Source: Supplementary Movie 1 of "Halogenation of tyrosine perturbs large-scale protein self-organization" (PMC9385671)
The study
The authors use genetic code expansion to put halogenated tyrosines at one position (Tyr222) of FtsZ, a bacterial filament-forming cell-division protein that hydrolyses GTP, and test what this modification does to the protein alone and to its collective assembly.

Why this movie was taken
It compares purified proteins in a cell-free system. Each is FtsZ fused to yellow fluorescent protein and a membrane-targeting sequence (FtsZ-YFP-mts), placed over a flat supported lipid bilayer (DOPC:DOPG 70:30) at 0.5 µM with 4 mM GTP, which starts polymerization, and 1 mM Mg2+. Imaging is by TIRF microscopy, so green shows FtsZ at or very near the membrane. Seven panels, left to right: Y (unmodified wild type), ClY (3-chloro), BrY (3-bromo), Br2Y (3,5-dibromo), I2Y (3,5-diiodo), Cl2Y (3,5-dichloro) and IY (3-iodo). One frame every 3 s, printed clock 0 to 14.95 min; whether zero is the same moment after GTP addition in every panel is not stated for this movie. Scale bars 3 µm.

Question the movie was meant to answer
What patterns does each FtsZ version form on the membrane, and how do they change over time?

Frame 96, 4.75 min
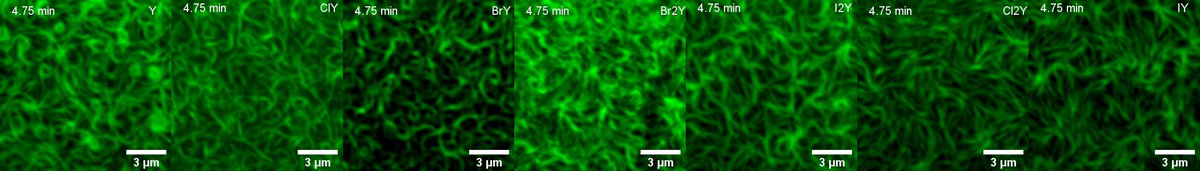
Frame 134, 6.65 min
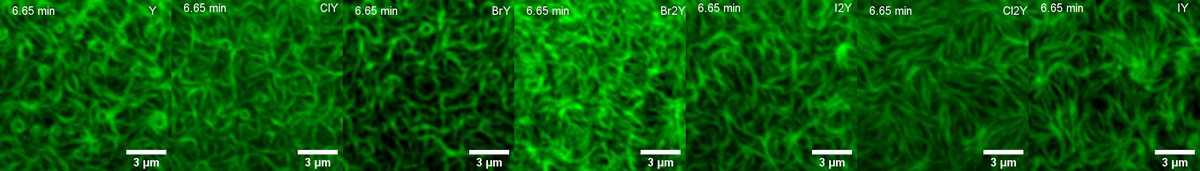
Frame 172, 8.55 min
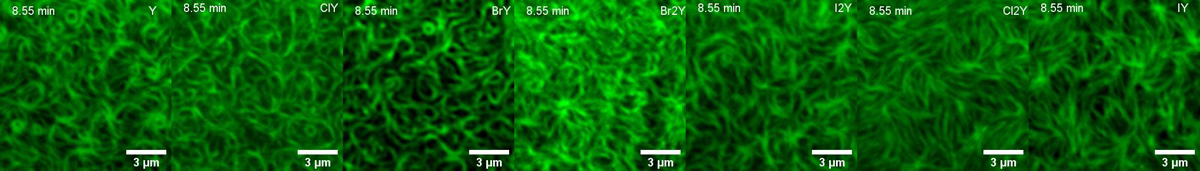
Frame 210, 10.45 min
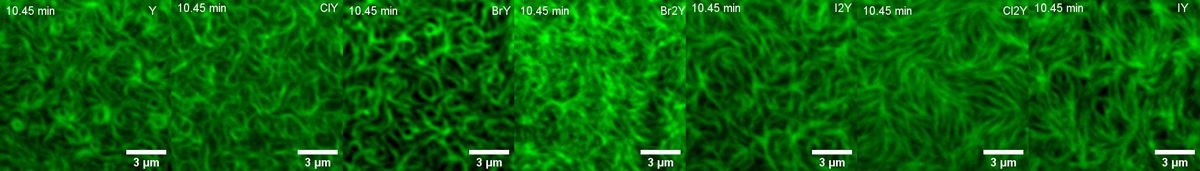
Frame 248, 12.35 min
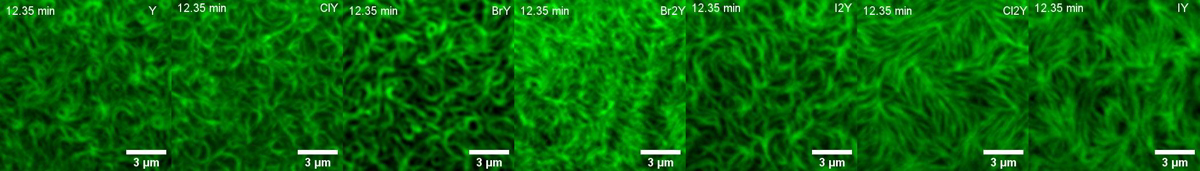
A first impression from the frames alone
A small dark-cored swirl keeps one site in the crowded Br2Y mesh for about ten minutes. Seen: from about 4.25 min a swirl with a dark core roughly 0.5 µm wide and a bright rim sits at nearly the same place in almost every sampled close-up to about 14 min. A similar core is there at 14.95 min, with the position uncertain at 14.5 min. The bright nodes and long strands around it form and dissolve meanwhile. The notes record a small swirl only late and emphasise a node lasting about seven minutes, so this curl may be the longest-lived structure in the field. Inference: it is either a self-maintaining treadmilling vortex, showing that Br2Y keeps ring-scale curvature hidden by crowding, or a bilayer flaw that filaments must bend around. The first would separate intrinsic curvature from the overall mesh appearance.

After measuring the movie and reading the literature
A small slow FtsZ whirl holds its place
In one recording of a crowded layer of dibrominated FtsZ filaments, a single ring-sized whirl with a dark centre stays within about 0.1 µm of one spot for at least eleven minutes, and its inner rim shows a net clockwise drift at about the speed the authors report for rings of this variant.

FtsZ filaments grow at one end and shrink at the other, so curved filaments on a flat membrane can chase each other round in rings. The first reader saw one dark-centred curl in the dibromo-tyrosine (Br2Y) panel keep its place while the mesh changed, and asked whether it was a vortex or a membrane flaw. The decisive tests of that choice, a lipid label and a second Br2Y recording, are not available.

The curl is real: one site in one movie. A dark core with a bright rim is detected in 219 of the last 224 frames, wandering by about 0.1 µm. It is the strongest persistent core in the panel in each span tested. None of 62 phase-randomised movies reaches its score, though margins are thin. It forms between about 2.6 and 3.8 min and is still there at the end, so at least 11 min is a lower bound. Drift, focus, saturation and repeated frames do not explain it.

It also shows net clockwise motion. Of 1,080 test centres, the highest asymmetry is at this site, and none of 30 surrogates matches it at its own best core. But rotation is not steady: 6 of 7 separate blocks are clockwise, which 21 of 270 random centres equal in sign. At the inner rim the speed is 10.5-17.4 nm/s for lags of 9-27 s. Farther out it could not be measured, and an earlier impression of equal speed at all radii did not survive a repeat. The source paper lists 14.52±4.49 nm/s and 0.92±0.18 µm for Br2Y rings, and the parent protein is known to turn clockwise. A permanent hole fits poorly, because the site was at times brighter than half the field. A real vortex pinned by a small defect remains possible.

The meaning is modest. The paper already states that Br2Y forms treadmilling rings and plots their sizes and speeds, so curvature was not hidden. I found no single-vortex lifetime there. A related FtsZ/FtsA study gives ring lifetimes of 5-6 min and simulates stable spirals in dense layers of rigid filaments that its authors did not see in experiments. One curl recalls that prediction without testing it. Eleven minutes is only about three turns, and the whole Br2Y texture changes slowly; what causes the persistence is untested.

Dark cores alone mislead. Across the seven panels 33 sites hold a core as persistently, but only two circulate clockwise: this one and a marginal one in BrY. The behaviour is therefore neither general in Br2Y (1 of 13 core sites) nor shown to be special to it. Movie 2 has no Br2Y panel and reuses the wild-type and Cl2Y recordings.

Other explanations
1. Open bilayer hole that filaments bend around: about 5%. For: fixed site. Against: the core pixel was brighter than half the field at frames 16-18 (0.54-0.59), around 43-45 (0.60-0.64) and on average at 161-165 (0.59); a hole predicts no net circulation. Not excluded without a lipid label.
2. Vortex pinned by a small defect: about 15-20%, a sub-case of the best explanation. For: site stability. No direct evidence; not separable with one channel.
3. Unrelated gaps by chance: about 5%. Against: 0 of 62 surrogates. For: margins are thin (0.297 against 0.286; 0.318 against 0.298).
4. Static gap whose apparent rotation is a fluctuation: about 8%. For: 6 of 7 blocks positive is matched by 21 of 270 random centres; of 33 persistent cores across all seven panels, only 2 circulate clockwise at 0.25 or more, so most persistent dark cores are static. Against: the whole-span asymmetry is the panel's extreme.
5. Drift, repeated frames, saturation or focus: about 2%; not supported by a check.

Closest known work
PMC9385671 (source, opened): Br2Y rings of this size turning at about 14.5 nm/s. Same object, size and speed.
PMC5979038 (opened, passages): nearest for the object. FtsZ-YFP-mts on bilayers gives clockwise, 'locally stable dynamic vortices' in quasi-steady state, 34 nm/s; dense layers become nematic. Differs in variant and Mg2+.
PMC10709145 (opened, passages): nearest for lifetime. FtsZ/FtsA chiral rings persist about 5-6 min and vanish at high density; simulated rigid curved filaments keep stable rotating +1 spirals, which the authors say they never observed in experiments. Differs in anchor, protein and speed.
PMC6917738 (opened, passages): ZapA makes patterns persist without slowing treadmilling; networks, not one vortex.
PMC7320174 (opened, introduction passages only): vortex formation is robust across FtsZ-YFP-mts variants.
PMC11473364 and PMC7986231 (search abstracts only).
Left as new: the observed survival of one Br2Y vortex at a fixed site for at least 11 min in a dense mesh.

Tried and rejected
Constant linear speed at all radii: withdrawn. It appeared at one lag with one detrending window but not when repeated with another.
Steady rotation in every block: withdrawn; 6 of 7 non-overlapping blocks, not all.
Longest-run test with 3 px search and gap filling: uninformative, nearly every panel gave 280-292 frame runs.
Dark core as proof of a vortex: rejected; 33 persistent cores across panels, 2 clockwise-circulating; the top I2Y and IY cores are static triangular gaps.
Rotation unique to Br2Y: rejected; Y (122,35) 0.44 and BrY (132,38) 0.51 in single 75-frame windows. Counter-clockwise values also occur, for example BrY (132,132) -0.52 in frames 1-75, so the asymmetry measure is noisy in short windows.
Longest-lived structure in the field: not established; nodes and strands were not tracked.

